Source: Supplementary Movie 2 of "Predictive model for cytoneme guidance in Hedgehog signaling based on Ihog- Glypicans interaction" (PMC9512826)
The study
The authors use Drosophila epithelia to ask how cytonemes (thin, filopodia-like signalling protrusions) are oriented in Hedgehog signalling. They change levels of the Hedgehog co-receptor and adhesion protein Ihog, and of glypicans, in neighbouring cell populations, and build a mathematical model.

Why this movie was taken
It accompanies fixed wing disc images of the same confrontation, since fixed tissue cannot show dynamics. It is in vivo confocal imaging of a pupal abdominal histoblast nest in which anterior (A) and posterior (P) compartment cells both overexpress Ihog, one side tagged with CFP, the other with RFP. Which tag marks which compartment is not stated; by analogy with the paper's figure, CFP is probably A and RFP probably P. Left panel: merge, IhogCFP green, IhogRFP white. Middle: IhogCFP alone. Right: IhogRFP alone. Numbered coloured dots appear to be the authors' manual tracking marks on some cytonemes. Printed clock 0 to 28 min, 15 frames, about 2 min apart. Scale bar 15 µm.

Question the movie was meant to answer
When both facing populations overexpress Ihog, are cytonemes present at their border, and if so, how do they behave over time?

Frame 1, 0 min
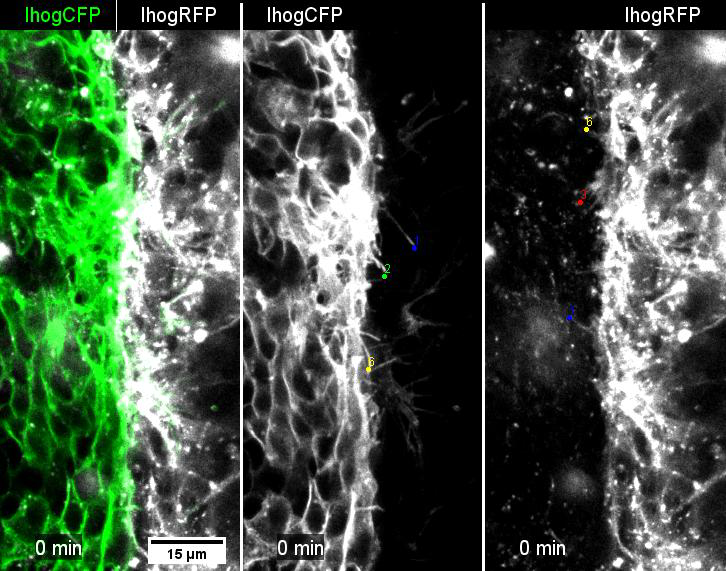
The abdominal histoblast nest is an epithelium of small progenitor cells divided into anterior and posterior compartments. Normally, posterior cells make Hedgehog and anterior cells receive it through Patched with the co-receptor Ihog. Both kinds of cell can send out cytonemes, thin actin-based protrusions that are thought to carry ligand and receptor to contact sites, mainly along the basal side. Ihog is also an adhesion protein: from other work, it binds Ihog on neighbouring cells (PMC8131103) and interacts with glypicans, and excess Ihog in one compartment slows most histoblast cytonemes (PMC8410076). Here both populations have excess Ihog, so the experiment asks whether strong Ihog on each side still permits protrusions across the border, and whether they stay dynamic.

At the start, the two populations meet along a fairly straight, unmixed front, where Ihog-rich membrane is dense on both sides. Cytonemes are already present. IhogCFP cells, probably anterior, send thin processes into the opposing territory, one tracked example reaching roughly 9 µm. Farther in, a lower set of IhogCFP branches fans out from a faint sheet of membrane that joins the front, probably a thin basal extension of IhogCFP cells; an upper set has no visible base in this plane. IhogRFP cells send shorter, fainter processes the other way. IhogRFP puncta lie scattered among the IhogCFP cells, possibly vesicles or cytoneme fragments. High Ihog on both sides therefore does not abolish crossing; one frame cannot show whether these cytonemes are stable.

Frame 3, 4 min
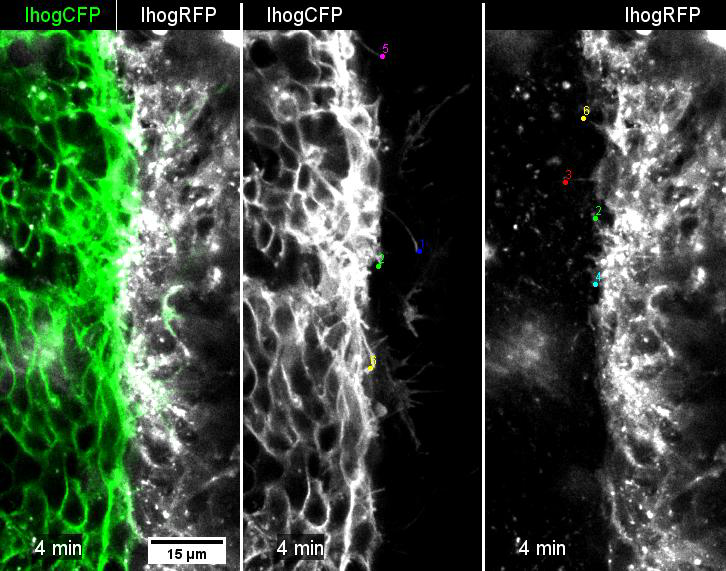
Cytonemes on both sides of the border are remodelling within minutes, so facing high Ihog has not locked all of them in place. Among IhogRFP cells, one tracked process (1) withdraws about 4 µm by 2 min and is no longer tracked at 4 min, while another (3) reaches about 3 µm farther among the IhogCFP cells and short new ones (2, 4) are picked up at the front. IhogCFP cells extend a new process (5) by about 2 µm between 2 and 4 min, while far along the front another (2) shortens to the border. Rates of 1–2 µm/min would fit actin assembly and disassembly, though actin is not labelled.

The long IhogCFP cytoneme (1) persists, with its tip moving only about 1 µm in the field. The cells on both sides meanwhile slide about 1 µm along the front, carrying its base with them, so the shaft bends because base and tip move apart. The tip lags the surrounding IhogRFP cells too, so nothing here shows that it is held by adhesion to them. The distant IhogCFP branches also persist but change shape. The populations remain unmixed; the broader change in cell outlines probably reflects a focal shift, which could also hide or reveal some processes.

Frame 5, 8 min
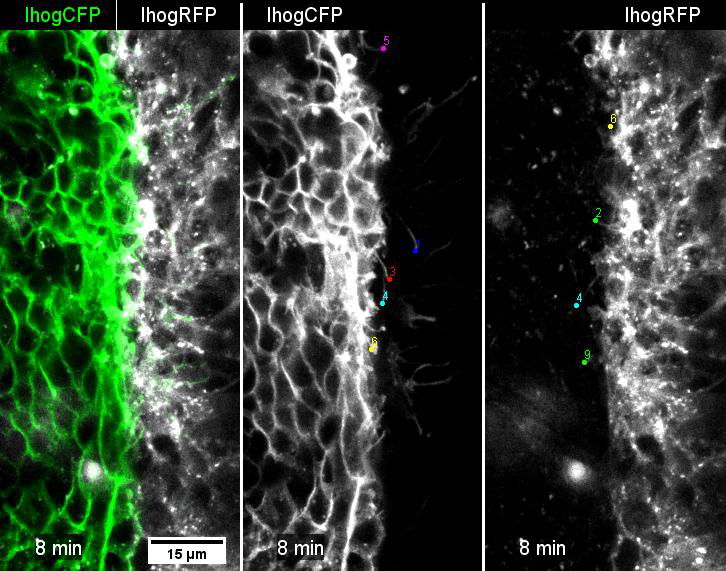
Cytonemes keep turning over on both sides of the border, but each on its own schedule, so shared high Ihog neither freezes nor clears them together. Among IhogRFP cells, process 3 withdraws about 5 µm by 6 min and is untracked at 8 min. Process 6 holds until 6 min, then pulls back about 6 µm. Process 4 instead grows about 4 µm deeper by 6 min and holds that depth, and 9 appears and lengthens about 2 µm. Process 2 keeps its depth but sweeps its tip about 2–3 µm along the front and back, as a searching protrusion would.

IhogCFP process 1 keeps its tip within about 1 µm while its shaft fades near the base, probably leaving the plane. New IhogCFP processes 3 and 4 run mainly along the border, and the tracked tip of 4 travels nearly 7 µm along it between 6 and 8 min, the fastest advance so far. The distant IhogCFP branches splay and then become straighter, directed away from the border. They partly overlap IhogRFP membrane, possibly through Ihog–Ihog adhesion, though overlap alone cannot show binding. Cell outlines suggest further focal drift, which could exaggerate some losses.

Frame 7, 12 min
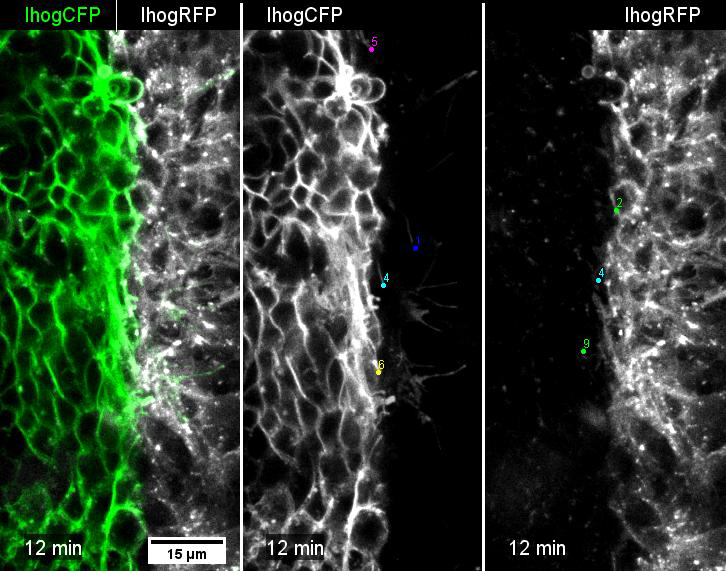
Withdrawal dominates among the tracked cytonemes over these four minutes, but not everywhere, so the same high-Ihog setting allows retraction and growth side by side. IhogRFP cells pull process 2 back about 4 µm to the border. Process 4 loses a similar depth, ending its hold, and its tip also slides along the front; process 9 keeps its reach.

On the IhogCFP side, process 4 lengthens slightly by 10 min, then shortens about 3 µm by 12 min; 3 is untracked by then, and 5 retreats about 4 µm. Process 6, until now a stub at the border, does the opposite and runs about 5 µm along the front between 10 and 12 min. Process 1 keeps its tip nearly fixed in the field, but the cells on both sides slide 1–2 µm past it along the front. A tip gripping an IhogRFP cell should have moved with it, so firm attachment there looks unlikely; its base is now out of plane. The distant branches also persist, and one of the lower ones now reaches farther from the border.

Rounded IhogCFP membranes near one end of the front bulge toward an indented IhogRFP edge; they may be blebs or cells entering the focal plane. The populations still do not mix.

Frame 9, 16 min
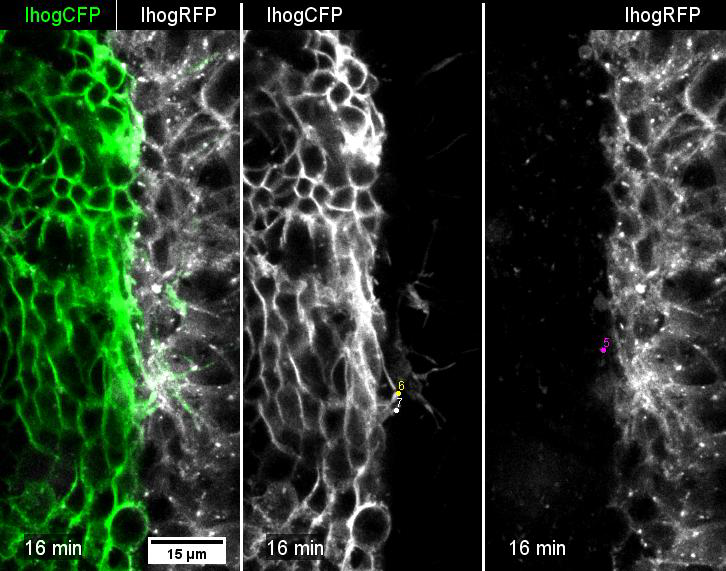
The long IhogCFP cytoneme that had kept its tip in place since the start now withdraws, so high Ihog on both sides does not make even a long crossing process permanent. Process 1 pulls back about 4–5 µm along the line of its shaft by 14 min and is untracked at 16 min. In other histoblast work, excess Ihog slowed most cytonemes when only one compartment was tested (PMC8410076); whether matched Ihog on the facing cells weakens that effect is a guess from this movie alone. IhogRFP process 4 slides about 3 µm along the front and 9 retreats slightly, then both drop out, while a short one (5) is picked up at the front.

IhogCFP process 6 keeps growing, by about 6 µm more, and now runs obliquely across the border; 7 is picked up beside it. Both lie close to the lower distant branches, which persist where IhogRFP strands converge, perhaps a shared adhesive zone. The upper branches condense into a tuft with a longer spur.

Near one end of the front, the rounded membranes now resolve into cell-sized outlines, favouring cells entering focus over blebs. IhogRFP outlines sharpen too, so focal drift may account for some lost processes.

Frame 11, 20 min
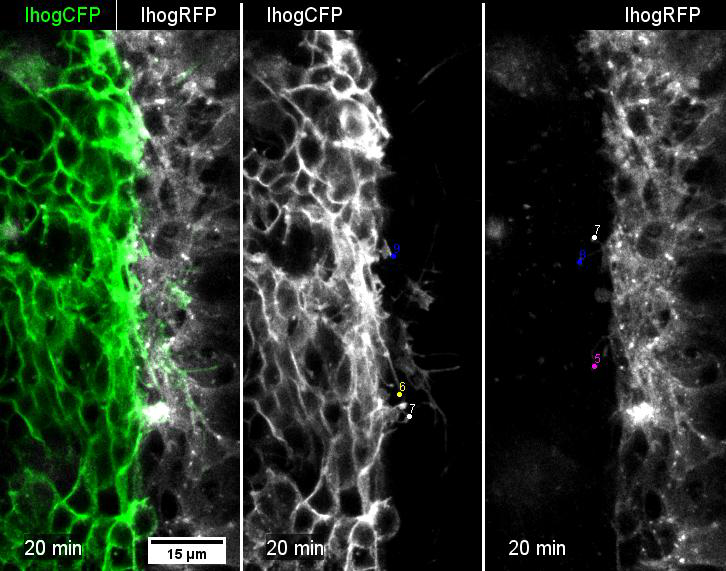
Cytoneme extension now becomes common on both sides, so neither population has stopped making protrusions under high Ihog. IhogRFP cells send out process 8, which advances about 5 µm among the IhogCFP cells between 18 and 20 min, while neighbouring 7 advances about 3 µm. Process 5 reaches about 3 µm deeper by 18 min, then partly retreats as its tip slides along the front, suggesting exploration rather than a fixed hold.

IhogCFP process 7 lengthens about 3 µm, 6 shortens and recovers by about 2 µm, and a short process (9) is picked up. The distant branches persist, one growing along the border.

By 20 min, IhogRFP becomes intense over a patch about 4 µm across, where it overlaps IhogCFP process 7 and the swollen end of a second process beside it. This could be Ihog-mediated clustering in trans, but the patch is wider than either process, so bundled membrane or debris entering the plane would look similar. IhogRFP outlines give way to mottled membrane, probably another focal level, which may also reveal some "new" protrusions.

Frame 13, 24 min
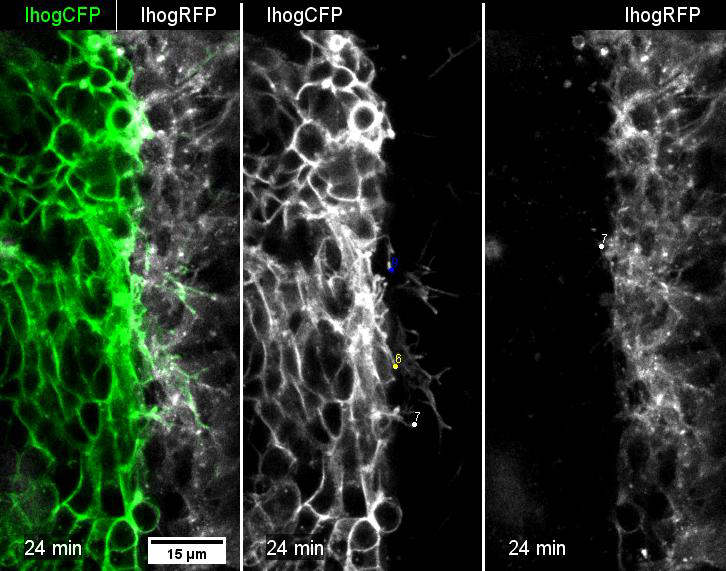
IhogRFP cells now withdraw their cytonemes while IhogCFP cells keep several out, so the advance at 20 min was a short exploratory bout. IhogRFP process 8 pulls back about 5 µm by 22 min, roughly as fast as it advanced, and is untracked by 24 min. Process 5 retreats and slides along the front before it too is lost, while 7 holds a short reach after retreating slightly.

IhogCFP process 6 shortens about 5 µm by 22 min, then stabilises; 7 lengthens slightly, and 9 shifts along the border as a thin, bent process. The process beside 7 stands out at 22 min as a thin stalk with a swollen end about 1.5 µm wide, then draws back about 3 µm by 24 min. The upper distant tuft reopens into spikes reaching about 4 µm farther from the border, showing that even persistent branches keep remodelling.

The large IhogRFP patch is gone by 22 min, leaving only small spots, although process 7 and its swollen-ended neighbour are still there. This weakens the idea of stable Ihog clustering in trans and favours transient membrane or debris. Focal drift continues, so some losses may be only apparent.

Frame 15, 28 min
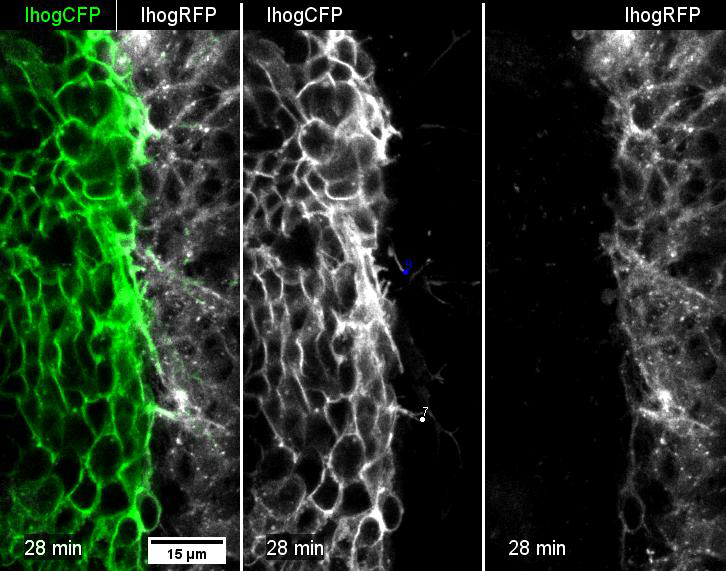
Cytonemes still cross the border at the end, so mutual high Ihog permits crossing throughout, with each cytoneme keeping its own lifetime. IhogCFP process 9 moves about 3 µm deeper by 26 min and then holds, while 7 lengthens about 2 µm and keeps most of that reach. Tracking of 6 ends by 26 min, but a strand still ends about 2 µm from its last tip, so this need not be withdrawal. IhogRFP process 7 slides 2–3 µm along the front, then is untracked by 28 min.

An IhogRFP strand now runs alongside IhogCFP process 7 and continues past its tip, which could be an adhesive pairing, though overlap does not prove binding. An intense IhogRFP patch lies about 4 µm from that tip, nearer the lower distant branches. It grows from a small spot already present at 24 min, so it is not the earlier patch returning to the same contact.

The distant IhogCFP branches thin; the upper ones break into fragments, while the lower sheet dims but still joins the front. IhogRFP outlines sharpen and a bright IhogCFP ring disappears, so focal drift probably contributes. The populations remain unmixed.

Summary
In Hedgehog signalling, cytonemes are thought to carry ligand and receptor between posterior producing cells and anterior receiving cells. Ihog is both a co-receptor and an adhesion protein. Here both histoblast populations carry excess Ihog, and they stay unmixed along an Ihog-rich front for 28 min. Cytonemes cross from both sides, mostly on independent schedules. IhogCFP process 1, about 9 µm long at the start, kept its tip nearly still in the field until 12 min while the cells on both sides slid about 3 µm past it, then withdrew by 14 min. IhogCFP process 6 was tracked longest, to 24 min: it grew by about 10 µm between 10 and 16 min and later shortened. IhogRFP processes were tracked for 10 min at most: several withdrew between 2 and 12 min, others advanced about 3–5 µm by 20 min, and 8 then retracted by 22 min. IhogCFP processes 7 and 9 still reached across at 28 min. More distant IhogCFP branches, the lower ones rising from a thin sheet joined to the front, remodelled but persisted until they thinned at the end. Most tips moved at 1–3 µm/min, which would fit actin turnover. Focal drift probably accounts for some apparent losses and gains.

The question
Yes: cytonemes are present at the border when both sides overexpress Ihog, and they extend, bend, slide, pause and retract over minutes. Crossing from both sides is visible at 0, 8 and 20 min, process 1 persists from 0 to 12 min and is gone by 16 min, and IhogCFP processes 7 and 9 still cross at 28 min. In other histoblast work, excess Ihog tested in one compartment stabilised about 75% of cytonemes by slowing them (PMC8410076) and lengthened lifetimes in anterior cells too (PMC5565369). In the study's wing disc movie with Ihog raised only in posterior cells, three of four tracked tips move about 0.5 µm or less in 13 min. Against these, the turnover here suggests that facing high Ihog does not stabilise many cytonemes, but tissue, imaging and tracking differ. Focal drift, 2-min sampling and selective tracking make lifetimes uncertain. With no one-sided or normal-Ihog border in the same nest, the movie cannot measure that difference, or show whether these cytonemes signal.

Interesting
First, the lower IhogCFP branches well inside IhogRFP territory fan out from a faint membrane sheet that joins the front, so they are probably protrusions on a thin basal extension of IhogCFP cells. The upper set is mostly unconnected in this plane and could be distal parts of cytonemes or shed fragments. I am fairly confident about the sheet, but not about the upper set. Fast volumetric imaging with sparse labelling, then laser-cutting near the border, would test this.

Second, IhogRFP strands converge near IhogCFP process 7 at 16 min, an intense IhogRFP patch covers it at 20 min, and a strand runs alongside it at 28 min. The bright patch at 28 min lies about 4 µm away and grew from a separate spot, so a recurrent contact is not shown. Transient adhesion, bundled membrane or debris all remain possible. My confidence in adhesion is low. Split-GFP contact reporters, or Ihog lacking its adhesive domains, could distinguish these.

Third, IhogRFP puncta among IhogCFP cells fall to roughly a quarter or less of their starting number by 28 min, mostly in the first 12 min. Allowing for the dimming of IhogRFP tissue does not remove the fall, so simple bleaching is not enough to explain it, but focal drift or the display's dark cut-off could. They might be transferred vesicles or cytoneme remnants being cleared. My confidence in a biological cause is low. Full-depth stacks with bleaching controls and endolysosomal markers would help.

